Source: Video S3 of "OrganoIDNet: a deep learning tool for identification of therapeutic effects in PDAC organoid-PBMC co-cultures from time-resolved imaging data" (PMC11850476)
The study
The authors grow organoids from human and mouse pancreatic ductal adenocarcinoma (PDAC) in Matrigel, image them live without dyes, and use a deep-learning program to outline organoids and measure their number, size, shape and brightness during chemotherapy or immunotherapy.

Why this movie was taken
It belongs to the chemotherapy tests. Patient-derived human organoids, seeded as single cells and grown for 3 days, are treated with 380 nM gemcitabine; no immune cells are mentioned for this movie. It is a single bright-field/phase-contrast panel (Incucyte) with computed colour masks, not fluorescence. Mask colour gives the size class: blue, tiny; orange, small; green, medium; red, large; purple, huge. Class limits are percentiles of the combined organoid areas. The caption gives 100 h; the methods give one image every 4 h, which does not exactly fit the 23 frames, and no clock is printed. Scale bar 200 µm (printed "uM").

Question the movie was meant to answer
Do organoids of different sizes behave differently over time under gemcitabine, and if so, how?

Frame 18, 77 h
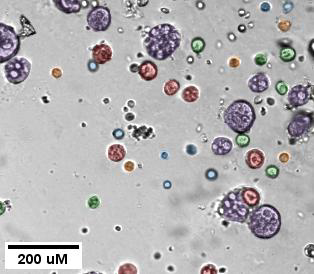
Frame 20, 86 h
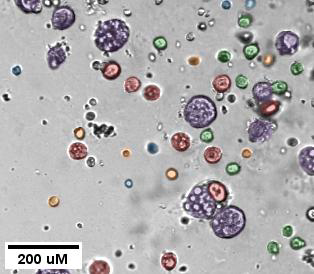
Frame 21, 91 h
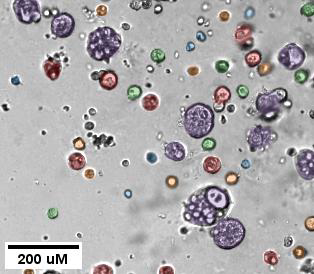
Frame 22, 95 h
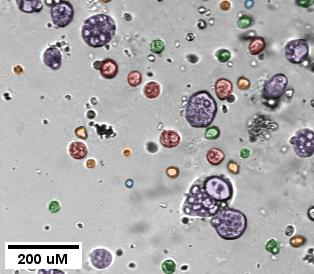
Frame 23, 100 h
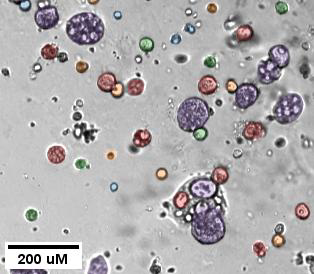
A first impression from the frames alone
Moulting: ragged organoids reappear smooth, with granular material left beside them. Seen: the upper-left organoid is ragged at 82–86 h, draws away from granules that stay behind by 91 h, and is smooth-edged at 95 h. The right-hand group is ragged at 86–91 h, and at 95 h a smooth oval lies beside a patch of granules. The heap of 95 h is replaced at 100 h by a rounded body of about 60 µm next to leftover vesicles. Inference: surviving cells may repeatedly shed dying neighbours and close into a clean epithelium. Fraying would then be a reversible stage and not the end of the organoid, which matters for scoring drug killing from outlines. Epithelia are known to extrude dying cells, but recovery of a whole organoid from this state is not shown by the background. Focus and overlap are the main rivals.

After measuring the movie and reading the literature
Ragged organoids leave debris; healing not shown
In the drug-treated movie one ragged tumour organoid clearly separates from granular debris, but its outline does not become smoother, an untreated organoid also lies beside its own debris, and in two granule-coated bodies the computer outline vanishes and returns, so recovery of a dying organoid is not shown.

The tests that decide this claim, z-stacks, a viability dye and regrowth after washout, cannot be run on this movie. Of the three named places, none shows an organoid that is both smooth and recovered; one shows clear parting from granules.

The idea matters because outline software treats fraying as death. If an organoid could shed its dead cells and close again, a drug's effect would be overcounted.

At the upper left, an organoid is lumpy from 73 h and granules form on its upper side. Between 86 and 95 h two granules stay within about 2 px while the organoid's centre moves about 12 um away. But its outline is no smoother than before, its later end includes a bright neighbouring cell, and at 100 h it lies nearly where it was at 73 h. I could not remove that neighbour reliably from the outline, so growth or shrinkage is not known.

The right-hand heap of 95 h is followed by a body of about 61 um in the same place. A body of 65 um was already visible in the granules at 91 h, and the later one is still coated. The oval above it overlaps a defocused body, so its identity is open. The final step is the one abnormal step of 22: 42% of landmarks match, against at least 68% in all others. Missing frames are a possible cause, not a shown one.

Other movies weaken a drug-specific reading. In untreated S4 one compact organoid lies beside a granule streak it has moved off, and is later ragged; its measured roughness shows no clear trend. In S1 one granule-coated body is unmasked for five frames and then masked again, still ragged. In S5 one large heap does not return in the frames viewed. Global sharpness hardly changes at the switches, which counts against a simple focus slip; the S1 body's texture does become less granular, which resealing would also give.

The best account is debris shed into gel, small body movements, overlap and unstable masks. Organoid migration in matrix is known, and gemcitabine death of PDAC organoids has been imaged with a death dye. The source paper says debris goes undetected; Figs 2-5 and the text read show no return from fraying. What remains is narrow: in two bodies a lost mask came back, so one missing outline does not prove death. Whether those bodies live is untested.

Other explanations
1. Survivors shed dying neighbours and reseal (first reader). For: 1 of 3 bodies parts from its granules; grey texture of the S1 body becomes less granular at f23 (Laplacian 72.2 to 58.4). Against: 0 of 3 shown smooth and recovered, no roughness trend, no viability test, similar layout without drug. About 10%.
2. Another organoid moves or overlaps. For: right-upper has a defocused second body and the last step is discontinuous. About 60% for the right-upper place only; not tested directly.
3. Mask flicker alone. For: masks drop and return in 2 granule-coated bodies. Against: images change too.
4. The remaining bodies are also dying. Cannot be excluded; needs dyes.
5. Merged bright neighbour gives a false smooth end. For: at the upper left the satellite is separate at f6-11, f17-18 and f23 but inside the outline at f20-22. Likely a contributor.

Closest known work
Nearest in system: PMC9645660 OrganoID (opened by keyword): gemcitabine on PDAC organoids, images every 4 h with propidium iodide; counts and area fall, debris left out of masks. Same: drug, tumour type, outline scoring. Differs: no fraying-and-return in the passages read. Nearest in behaviour: PMC7903752 (opened by keyword): pancreas and cholangiocarcinoma organoids migrate, fuse, rupture, change size and degenerate; no drug, and no debris-then-compact sequence in what was read. PMC6514079 (opened by keyword): about one in ten chick intestinal organoids moves through Matrigel at 10-20 um/h. PMC12905249 (opened by keyword): colorectal organoids regrow after chemotherapy and washout, followed for up to 8 weeks; different tumour, drug and timescale. PMC10709344 (opened by keyword): resistant PDAC clones and cells leaving organoids under treatment. PMC8860846, PMC7810754 (not opened, abstracts): extrusion of dying cells. Left as new: only 2 observed cases of a granule-coated body losing and regaining its mask.

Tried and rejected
Texture outlines took in the halo and granules and a satellite-free outline failed in at least f12-14 and f19-22; both were dropped. The earlier 30 um shift from f18 was withdrawn because the mask gained the satellite. The S4 tracker switched organoids between f8 and f9; its roughness at f9-20 (0.038-0.071) shows no clear ragged-to-smooth trend, so S4 rests on the visual sequence and a trail match (NCC 0.72-0.89 at f10, 11, 13-15 against f12; only 0.51 at f9 and at most 0.52 from f16). Lower-centre fused pair checked: a vesiculated organoid at f16 gains a bright-rimmed envelope and an enlarging clear cyst at f17-22; not one of the three places, cause untested. Global focus slip not supported. Tests needed and not possible: z-stack, viability dye, drug washout, matched untreated well of the same protocol (S4 is the sandwich protocol).

